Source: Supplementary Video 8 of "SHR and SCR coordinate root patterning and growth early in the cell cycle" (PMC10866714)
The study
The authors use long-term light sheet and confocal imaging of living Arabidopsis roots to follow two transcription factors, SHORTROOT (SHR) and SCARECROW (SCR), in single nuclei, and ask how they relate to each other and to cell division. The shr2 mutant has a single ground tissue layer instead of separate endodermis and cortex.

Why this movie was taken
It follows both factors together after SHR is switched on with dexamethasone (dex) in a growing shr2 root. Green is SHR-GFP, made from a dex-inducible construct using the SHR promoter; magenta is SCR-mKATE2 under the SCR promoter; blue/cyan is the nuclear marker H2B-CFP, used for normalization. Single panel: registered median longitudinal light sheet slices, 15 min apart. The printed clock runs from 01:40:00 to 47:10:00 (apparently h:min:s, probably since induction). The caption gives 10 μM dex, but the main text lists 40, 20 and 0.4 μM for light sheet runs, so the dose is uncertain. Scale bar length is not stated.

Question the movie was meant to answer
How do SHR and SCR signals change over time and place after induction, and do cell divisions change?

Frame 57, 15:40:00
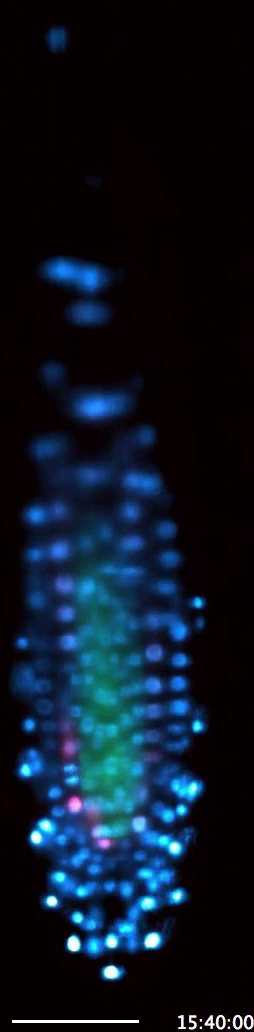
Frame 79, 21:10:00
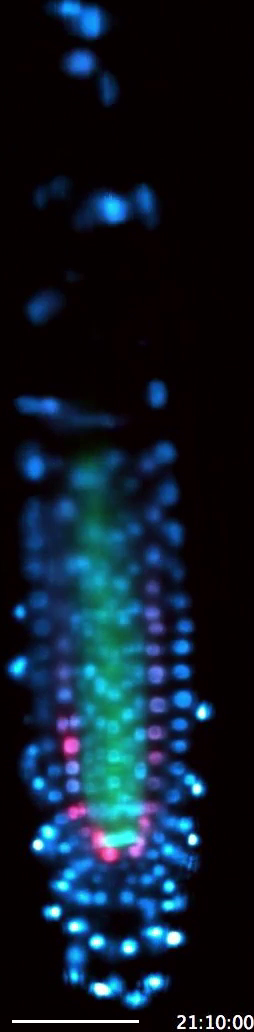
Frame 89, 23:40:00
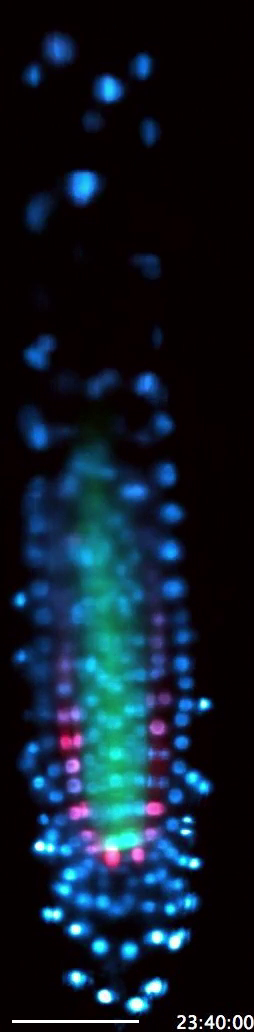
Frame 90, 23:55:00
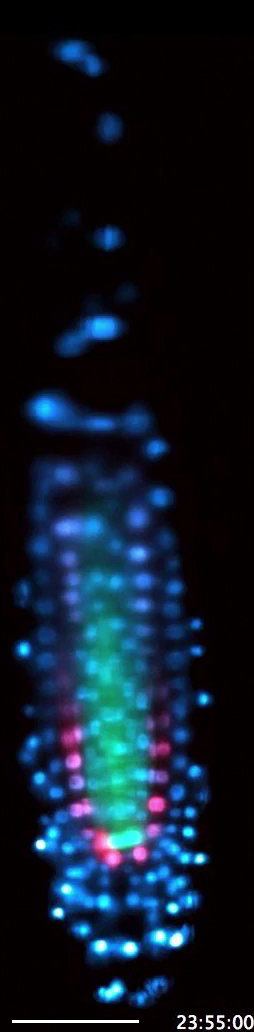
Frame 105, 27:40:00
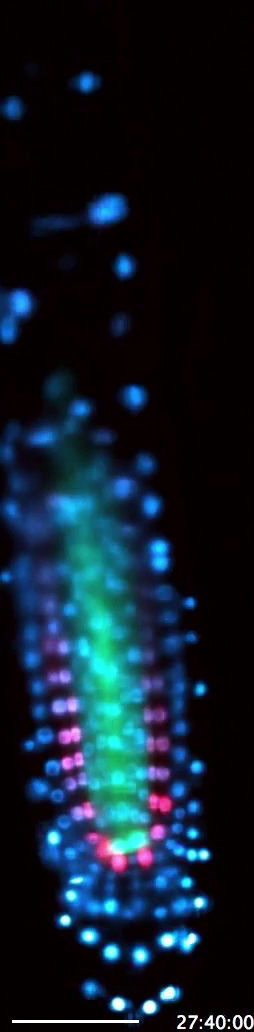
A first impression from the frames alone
Sisters with unequal SCR divide lengthwise within 15 minutes of each other. Seen: the sisters differ in SCR-mKATE2, yet the upper separates chromatin across the root axis at 26:25 and the lower one step later, nearly 11 hours after birth. Inference: time since the last division, or an early cell cycle window, may set both timing and competence, with SHR and SCR needing only to pass a modest threshold for orientation. A shared SHR history from one mother could also explain it.

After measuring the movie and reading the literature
Unequal-SCR sister cells divide lengthwise almost together
Two sister root cells with clearly different amounts of the regulator SCARECROW made the same lengthwise division within one 15-minute frame of each other; the paper already shows and plots this pair, and only two of the four sister pairs counted in this movie were that close.

The tests that would establish the cause could not be run: the movie has no cell cycle reporter, one root, and one optical section. The two that could be run limit the claim. Sister closeness held within one frame in only 2 of 4 pairs, and SCR at a fixed stage before division did not predict cycle length (n = 8, p 0.69 and 0.40), a null result with little power.

The observation itself holds. In the shr2 root, switching on SHR lets the single ground tissue layer divide lengthwise. One mother divides transversely at frames 56-58; its upper daughter separates chromatin across the root at frame 100 and the lower at 101. Their SCR/CFP display ratios just before were 0.98 and 0.61, with equal green. The printed 10.75 h cycle crosses a splice at frame 90 where time seems to be missing.

Of three other pairs, one probable pair divided in the same frame, a secure one differed by at least 75 minutes, and a probable one by 2 hours. The sister with more SCR went first in 1 of 4 pairs, the one with less in 2, with one tie. Lengthwise division was watched in 7 of the 8 cells; the eighth is inferred across the splice. No cell of the eight divided transversely, so these cells cannot show what sets orientation.

The early-threshold reading is not shown by this movie. The focal sisters carried visible SCR soon after birth, but 3 of 5 cells measured early in their cycle had none above starting level and still divided lengthwise. A display floor may hide it. The support comes from the paper's nuclear size and synchronization data.

Reading Extended Data Fig. 7 by eye, sisters differ by a median 0.57 h (n = 48) against 1.45 h for same-file non-sisters; the untreated panel alone is weaker, 0.71 against 1.17 h. Common birth time, size, position and SHR history remain mixed.

The paper already has the finding. Extended Data Fig. 5a-c shows this pair, with both SCR traces and division times, as representative of 16 pairs, and the text draws the same conclusion about SCR and orientation. Eight figures were opened; none states a sister-timing number. The nearest outside paper opened, PMC5414177, measured sister synchrony in the shoot meristem.

Seen: the timings, the SCR inequality, and that SCR did not order division in these four pairs. Inferred: that a shared cycle start explains the near coincidence. The result is real and already in print; little is left as new.

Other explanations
1. Shared SHR history from one mother. For: equal green in U and L; similar SHR traces in Extended Data Fig. 5b,c. Against: the authors find SHR does not itself start division. Not separable here; about 25% for timing.
2. Chance. For: gaps of 0, 1, at least 5 and 8 frames; the non-sisters B and C divided within a few frames of each other. Against: Extended Data Fig. 7 sisters closer than same-file non-sisters. About 25% for this pair being so close.
3. Equal birth size. For: nuclear areas late in the cycle are similar (180 vs 200 px). Against: 115 vs 162 px soon after birth, a noisy 2D measure. Open; a known effect in shoot meristem.
4. SCR sets timing. For: nothing significant. Against: null at fixed stage, n = 8, and the lower-SCR sister first in 2 of 4. Not excluded, about 15%.
5. SCR difference is display or focus artefact: below 5%, since blue is equal and the paper's normalized traces show about 2.6 vs 1.5.
6. Mistaken sisterhood of the focal pair: below 3%. For C/D and P/Q the risk is larger, perhaps 15% each.

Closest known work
Nearest: PMC10866714 (source, opened): same pair and same claim that late SCR does not decide orientation. Left as new: only a number for sister versus same-file timing, read by eye from its own figure.
PMC5414177 (opened, passages on sisters): Arabidopsis shoot meristem, 182 sister pairs, 46 synchronous and 125 asynchronous; synchronous sisters closer in birth size. Same timing question, different organ, no SHR/SCR.
PMC6446972 (opened, passages only): root meristem division intervals by position; no sister analysis in those passages.
PMC9942845 (not opened, search result only): SHR/SCR orient division planes in moss.

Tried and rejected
Came out against or null: sister closeness as a rule (2 of 4); SCR at fixed stage against cycle length (null, n = 8); visible early SCR in every cell (absent in 3 of 5 measured). Unusable: nuclear area as cycle proxy; back-tracking of B, C and D before about frame 73; root cap nuclei as a no-SCR baseline, because bright nuclei saturate to white; sister tracing in Video 10, sampled every 30 min with apparently frozen last frames. No duplicate frames or drift around the event apart from the frame 90 splice. The right pair born at 107 was left out because its lower cell lies at the stem cell position; the upper divides at 171-172 and the lower is not seen to divide by 182, a further pair that is not synchronous.
Could not be run: cell cycle reporter, 3D tracking of many pairs, neighbours matched for birth time and position.

